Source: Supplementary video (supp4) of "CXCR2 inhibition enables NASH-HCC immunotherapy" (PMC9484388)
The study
The authors treat mouse models of hepatocellular carcinoma arising on fatty-liver disease (NASH) with AZD5069, a small-molecule CXCR2 inhibitor, and/or anti-PD1 antibody, and examine the immune cells in the tumours.

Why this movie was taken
To follow immune cells over time in live tumour tissue. It shows ex vivo precision-cut liver slices from tumours of DEN/ALIOS mice (carcinogen plus high-calorie diet). Colours: CD8 green (T cells), Ly6G yellow (neutrophils), CD11c orange (dendritic cells and a subset of macrophages), CD45 magenta (leukocytes), CD31 white (vessel endothelium), Hoechst blue (nuclei). The movie opens with vehicle (left, bar 50 µm) beside AZD5069 + anti-PD1 (right, bar 40 µm), with an inset enlarging a boxed region; it ends on a single AZD5069 + anti-PD1 field (bar 50 µm). The printed clock (h:min:s) reads 0 in the first frame and about 20 min 25 s in the last; these are different clips, so the clock may restart. The frame interval is not given.

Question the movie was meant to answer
How are neutrophils, CD8 T cells and CD11c cells distributed in the tumour tissue, how do they move, do they contact one another, and does any of this differ between treatments?

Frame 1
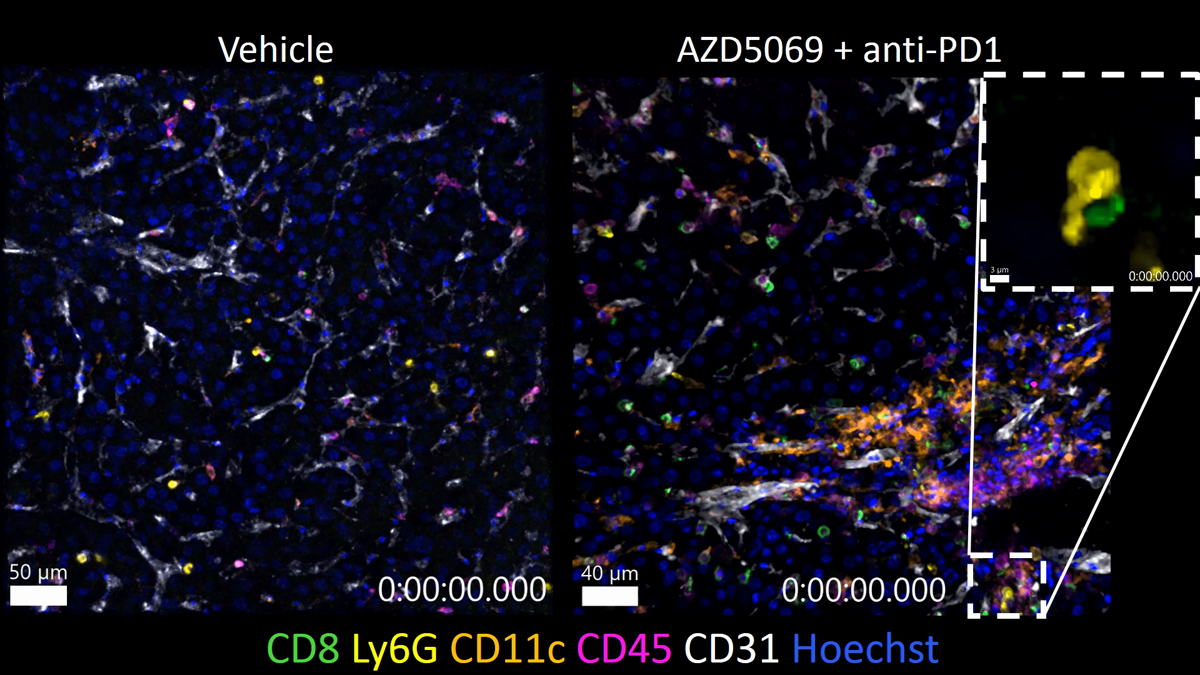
These are living slices of mouse liver tumour, in which hepatocyte-derived tumour cells, seen as large, round, spaced nuclei, lie between CD31-lined vessels. Immune cells normally arrive through such vessels. Neutrophils follow CXCL chemokines through CXCR2, CD8 T cells search for antigen-bearing targets, and CD11c cells can present antigen to them. AZD5069 blocks CXCR2, while anti-PD1 lifts a brake on T cells. A cut slice has no circulation, so the movie tests how cells already in the tissue move and meet, not fresh recruitment from blood.

At time zero the vehicle tumour is sparsely infiltrated: compact, rounded Ly6G neutrophils sit mostly singly, many near thin vessels, and CD8 cells are rare. In the treated tumour, CD8 cells, outlined by their surface stain, are scattered among the tumour cells and along vessels. CD11c and other CD45 leukocytes crowd into a dense aggregate beside large vessels and a cell-free space, probably a vessel lumen or a tear. Neutrophils persist despite CXCR2 blockade, and in the inset a lobed Ly6G body, one cell or two, abuts a small CD8 signal. This could be true contact or chance crowding; only persistence over time can help distinguish them. One field per treatment cannot establish a treatment effect.

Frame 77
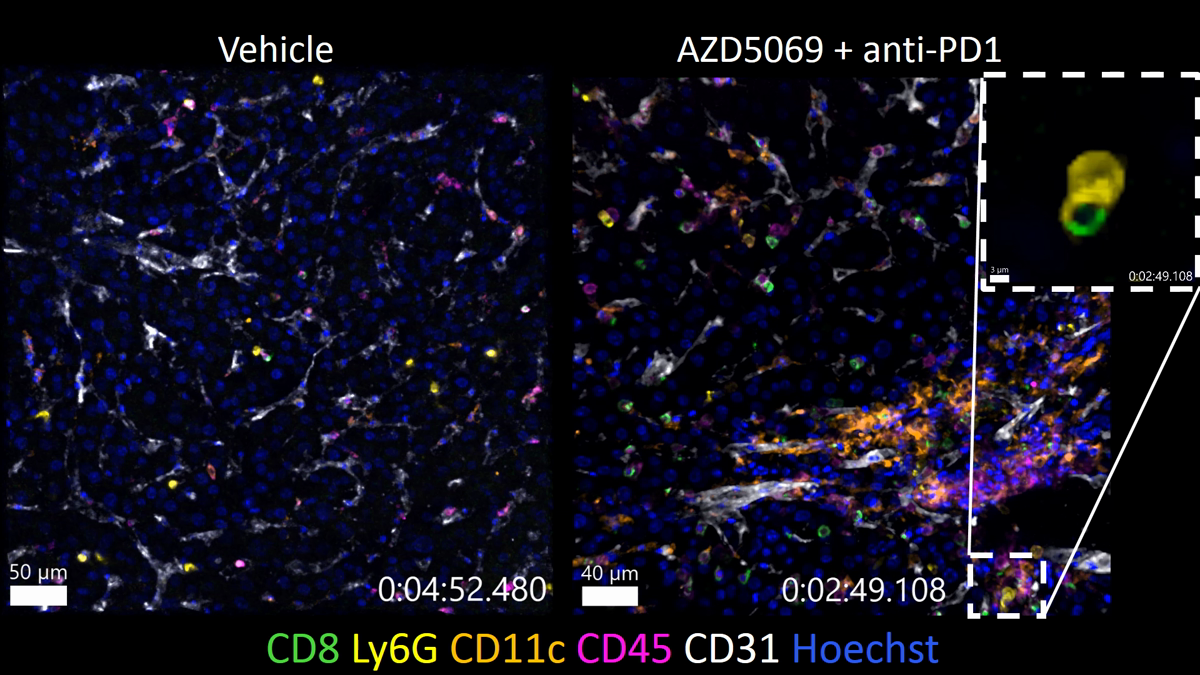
In the treated tumour, the neutrophil and CD8 T cell stay together for nearly three minutes and rearrange rather than pass each other, which makes chance crowding less likely. In the inset the neutrophil's lower lobe thins and its body rounds up, so the lobed body was probably one cell. In the main view the lobe is only thinner: it still runs as a Ly6G tail past the T cell, so it has not been fully withdrawn. The CD8 cell, now a small membrane ring, slides about 3 µm along the neutrophil to sit under its body. Probably actin-driven shape change and adhesion keep them apposed, but overlap in depth remains possible. The inset omits the crowded CD45 and CD11c cells around the pair, and nothing shows signalling or killing.

Another treated neutrophil crawls from a large CD31-lined vessel out between tumour cells, about 30 µm at 10 µm/min, with a bright Ly6G knob trailing and a dim front leading. A third shifts about 10 µm. Neutrophils therefore crawl despite CXCR2 blockade, perhaps through other receptors. The CD11c aggregate and CD8 cells elsewhere hold position. Vehicle neutrophils stay put over almost five minutes.

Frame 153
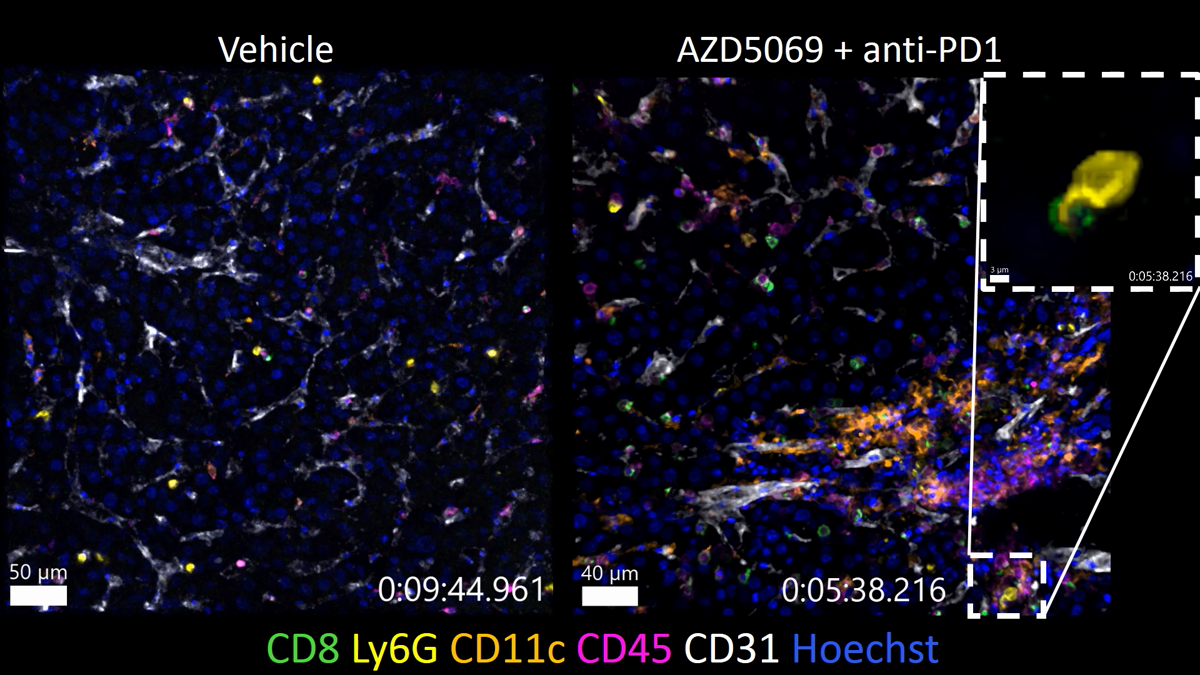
In the treated tumour, the neutrophil and CD8 T cell stay joined through 5 min 38 s, but their bodies are partly separating. Over roughly the first minute and a half, the neutrophil elongates away from its partner and the T cell shifts about 2 µm the other way. A tapered neck of Ly6G membrane crosses the CD8 ring, and the main view shows it continuing as a tail hooked past the T cell. A tail that stays behind while the body moves suggests an adhesive tether at the neutrophil's rear, stretched by actomyosin pulling. The still-distinct CD8 outline gives no sign of engulfment, though overlap in depth remains possible.

The neutrophil that crawled between tumour cells now stalls and stretches two arms around nuclei, probably competing fronts, although two touching neutrophils could look alike. Two others move about 10 µm each, one of them lengthening along a CD31-lined vessel, supporting continued crawling under CXCR2 blockade. Vehicle neutrophils hold position. One lies about 12 µm from a CD8 cell, with a CD45-positive body between them, so it is a neighbour rather than a clear contact. The clearer difference in these fields is motility. The CD11c aggregate stays put.

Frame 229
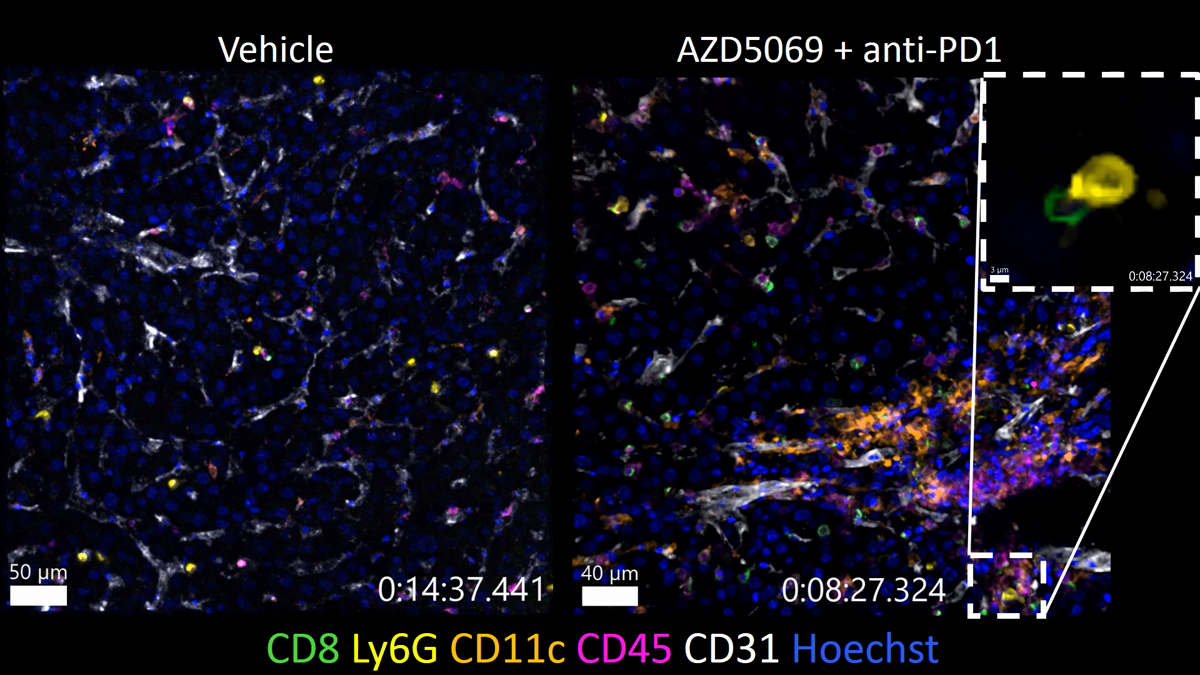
In the treated tumour, the neutrophil lets go of most of its hold on the CD8 T cell and pushes out on its opposite side, but does not leave. Its tail past the T cell thins and breaks by about 7 min, leaving a faint Ly6G patch at the T cell's far end, either shed membrane or a strand too thin to see. The stretched attachment was therefore temporary, probably released by actomyosin contraction at the rear. During the same minute a new process grows from the neutrophil's far side; the inset shows its tip as a separate Ly6G body, but the main view shows it joined to the cell. The neutrophil is probably turning its front away from the T cell. Ly6G is now bright on the side facing the T cell, where retracted membrane may be folded; this alone does not show a signalling synapse. The CD8 ring is open and intact, weakening engulfment further, while a smaller contact persists to 8 min 27 s.

Elsewhere, the two-armed neutrophil stays stretched over nearly 40 µm between tumour cells. One treated neutrophil advances about 13 µm and another spreads almost in place. Vehicle neutrophils and the CD11c aggregate hold position.

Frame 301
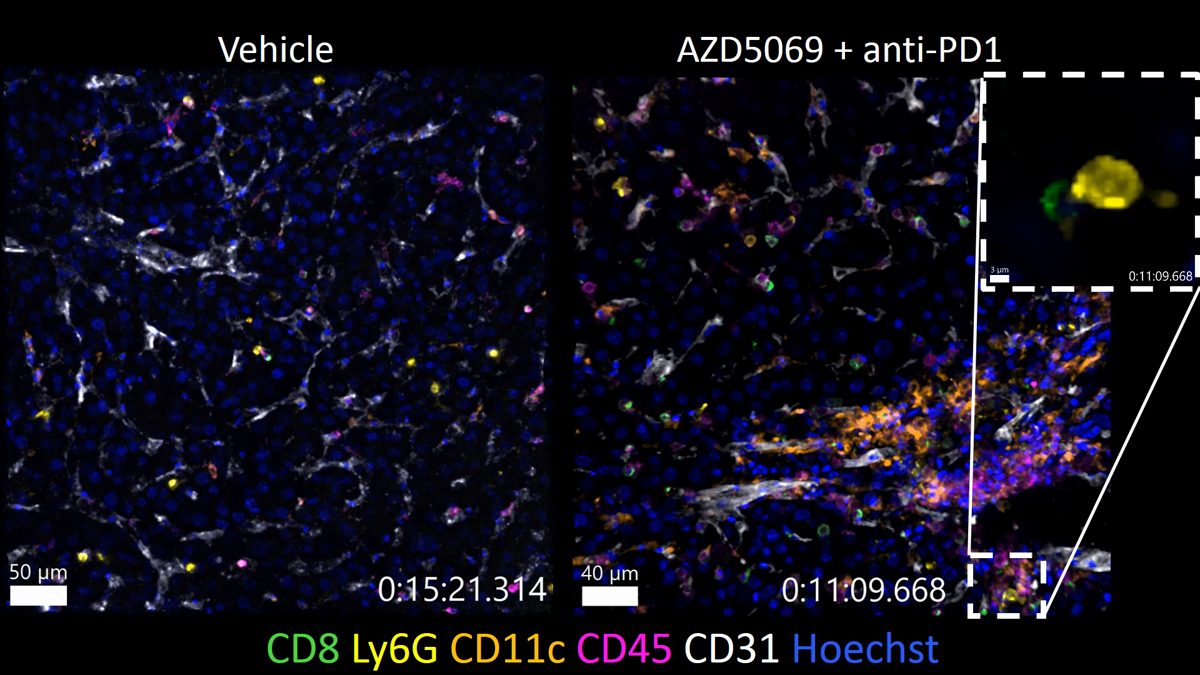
In the treated tumour, the neutrophil and CD8 T cell settle into a narrow, lasting contact. Through 11 min 10 s the neutrophil's body stays rounded in place, with only a short Ly6G tip pointing at the T cell and its process still extended on the far side. The neutrophil thus neither leaves nor renews its earlier hold, and the Ly6G patch left at the T cell's far end persists. The brightest Ly6G is no longer confined to the contact: a second patch lies along the underside, which fits shifting membrane folds better than a stable synapse. The CD8 ring opens into a crescent and then looks more irregular, so the T cell is probably changing shape or tilting through the optical plane; this does not show that it is dying.

The neutrophil stretched between tumour cells resolves its two arms. It draws its bright end about 16 µm along the lower arm to gather beside a CD45 cell, as expected when one front wins and the rear is pulled in, unless two cells are involved. The neutrophil that had spread gathers itself and moves about 12 µm. CD8 cells elsewhere and the CD11c aggregate hold position. The vehicle clip has stopped at 15 min 21 s, so its stillness no longer informs motility.

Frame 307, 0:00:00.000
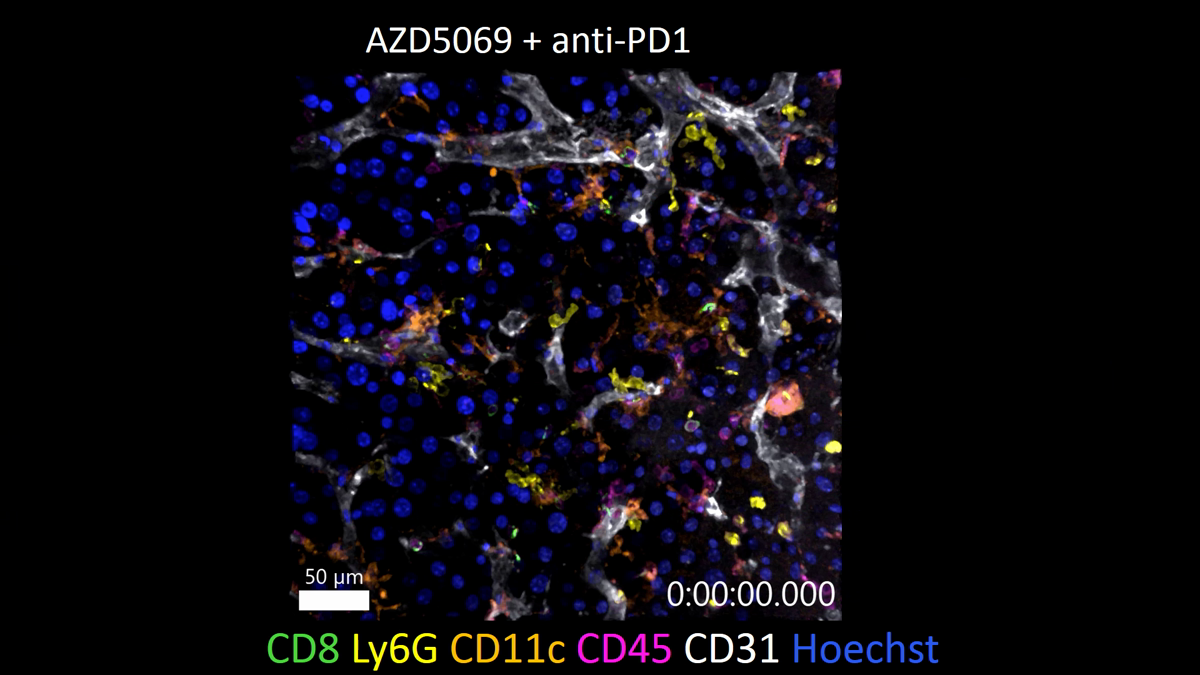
A second treated tumour field now starts its own clock at zero, so the cells here cannot be matched to the earlier neutrophil–T cell pair, whose narrow contact was unresolved when that clip ended.

In this field, neutrophils are plentiful despite CXCR2 blockade, again showing that the drug does not empty the tumour of them. Many have elongated or ruffled Ly6G outlines and gather in small groups along CD31-lined vessels and beside branched CD11c cells. Those shapes suggest crawling, perhaps guided by other chemoattractant receptors, while the compact, rounded neutrophils may be resting or dying. The CD11c cells form scattered patches with long processes, good for sampling neighbours, and a few small CD8 signals lie close to them, where antigen presentation is possible but not shown.

Beside one vessel, a body about 25 µm across carries CD11c and CD45 signal and a small Ly6G spot. It could be a macrophage that has engulfed neutrophil material, but a neutrophil at another depth, or nonspecific staining of a dying cell, would look similar.

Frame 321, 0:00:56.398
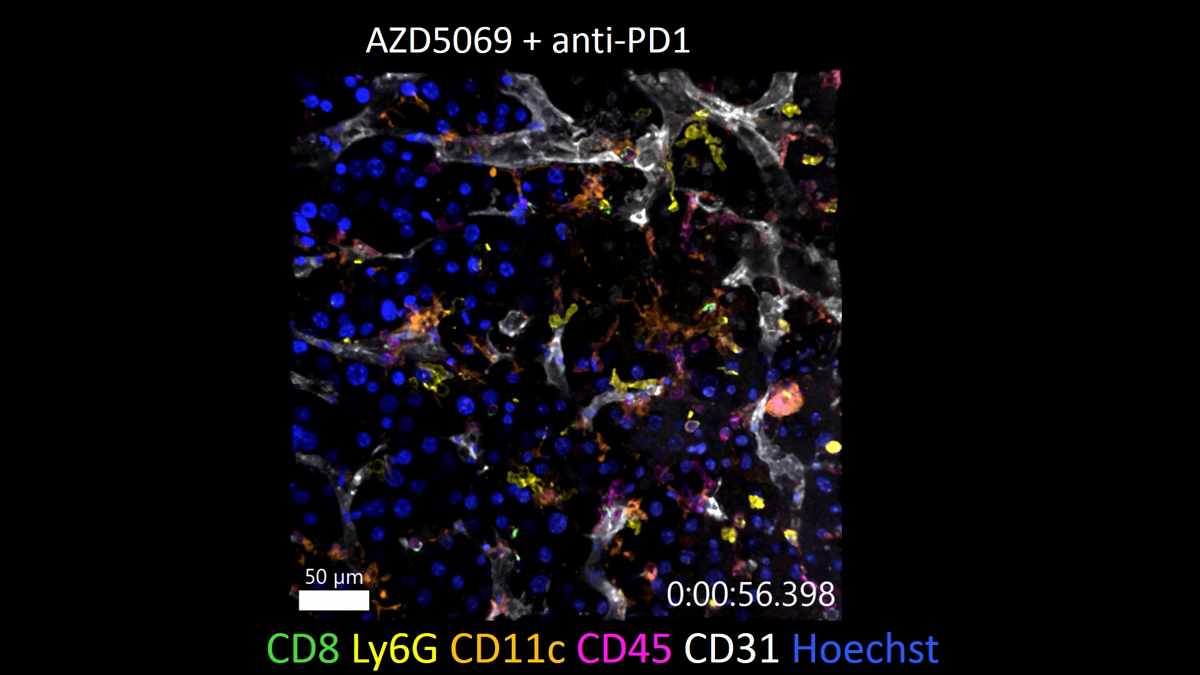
Neutrophils in this treated field reshape within a minute and at least one already travels, so CXCR2 blockade has not stopped their motor machinery. Below the large CD11c/CD45 body, a compact neutrophil crawls about 8 µm in 56 s, roughly a cell length. Beside the large upper vessels, the neutrophil group rearranges its looped and lobed Ly6G outlines, and a bright Ly6G knob at its top begins to slide along the CD31-lined wall. Lower down, neutrophil membrane flattens and lengthens along another vessel, probably by actin-driven protrusion over an adhesive surface. Most other neutrophils change shape in place, and the bright round one near the large body barely changes.

The branched CD11c cells stay anchored, and the CD8 signal beside the central patch keeps its place. Their proximity thus lasts nearly a minute, too short to distinguish antigen presentation from neighbouring position. The large CD11c/CD45 body keeps its Ly6G spot, leaving uptake, overlap and dying-cell staining all open.

Hoechst fades abruptly across the upper vessel region after about 36 s while other markers persist; this is probably an imaging or display effect, not nuclear loss.

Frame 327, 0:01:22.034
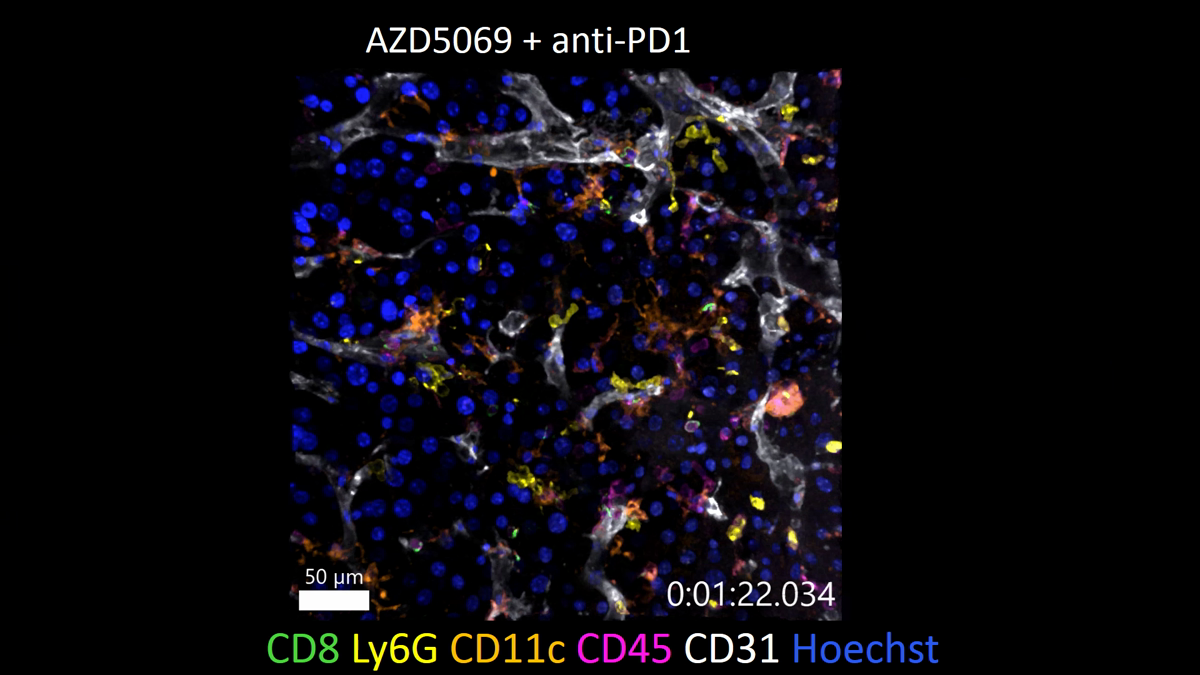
One neutrophil now leaves the group beside the large upper vessels, so crawling as well as probing is under way. Its bright Ly6G knob slides about 15 µm along the CD31-lined wall in 26 s, following a dim front that already reaches farther along the vessel. A burst this fast at one end is probably the rear snapping forward after the front has advanced; in isolated mouse neutrophils, rear retraction needs RhoA and myosin contraction (PMC3808352). The rest of the group, including the long, thin tail with its knob, stays in place.

Elsewhere most neutrophils remodel without travelling far. The neutrophil on the mid-field vessel draws in the upright projection at one end and becomes a thicker, ruffled strip against the CD31 surface, consistent with protrusion and retraction around persistent adhesions, which are not labelled. Some compact neutrophils below the large CD11c/CD45 body also change outline, so rounded shape alone does not mean dying.

The CD8 cell remains beside the central branched CD11c patch for 82 seconds, still without evidence of signalling. Hoechst returns in nuclei of the upper vessel region, confirming that its earlier loss was an imaging effect; a brief CD11c dropout elsewhere likewise reverses.

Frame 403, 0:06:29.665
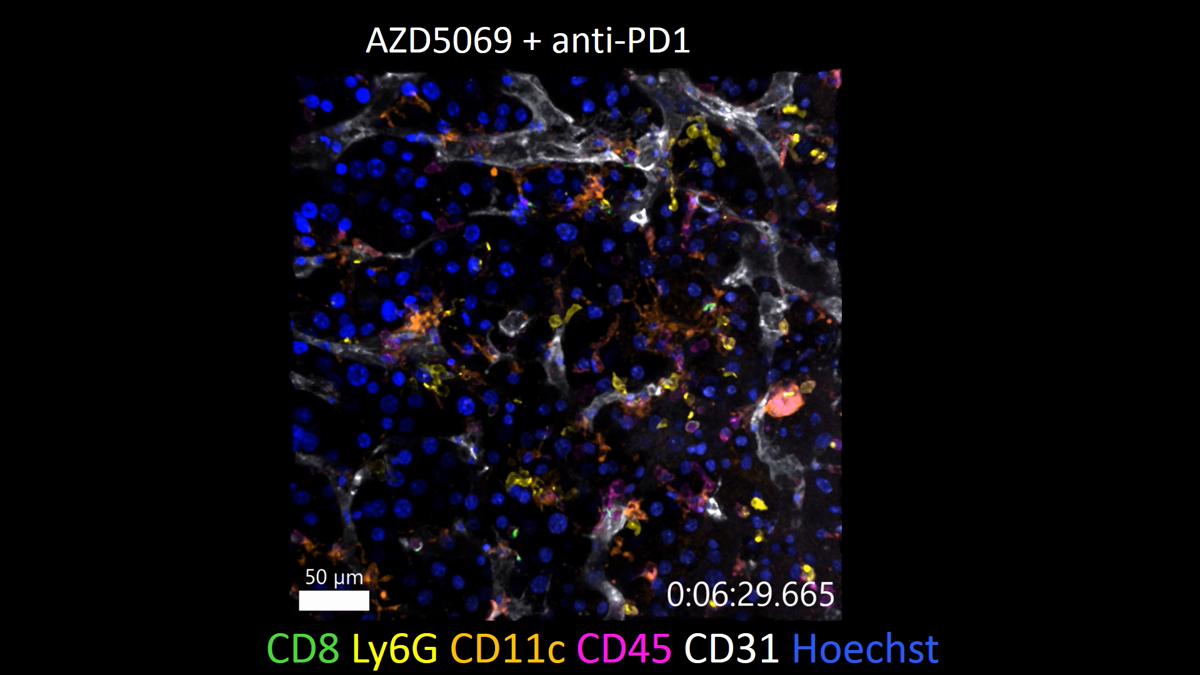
Over five minutes some neutrophils in this treated field travel far. The one that left the upper group crawls along the CD31-lined vessel and on into the tissue, covering about 60 µm at about 12 µm/min. Its bright Ly6G knob trails and a dim front leads, as in a polarised cell; it slows from about 4 min 20 s at a strand of CD11c- and CD45-positive cells. Whether it moved inside or outside the vessel cannot be told. Below the large CD11c/CD45 body, the compact crawler keeps one direction for about 27 µm at about 5 µm/min. Such persistence suggests stable front–rear polarity, perhaps guided by cues that bypass CXCR2. A second slides beneath a neighbour within about two minutes and then slows. The Ly6G strip on the mid-field vessel separates into two main bodies, so it was probably at least two neutrophils lying together.

From about 3 min, Ly6G signal appears at the flank of the large CD11c/CD45 body, then becomes a rounded cell beside it by 6 min 30 s. A neutrophil has probably entered the optical plane and touched or overlapped the body; uptake remains unproven. The CD8 cell and branched CD11c patch stay adjacent, consistent with prolonged contact but not proof of antigen presentation.

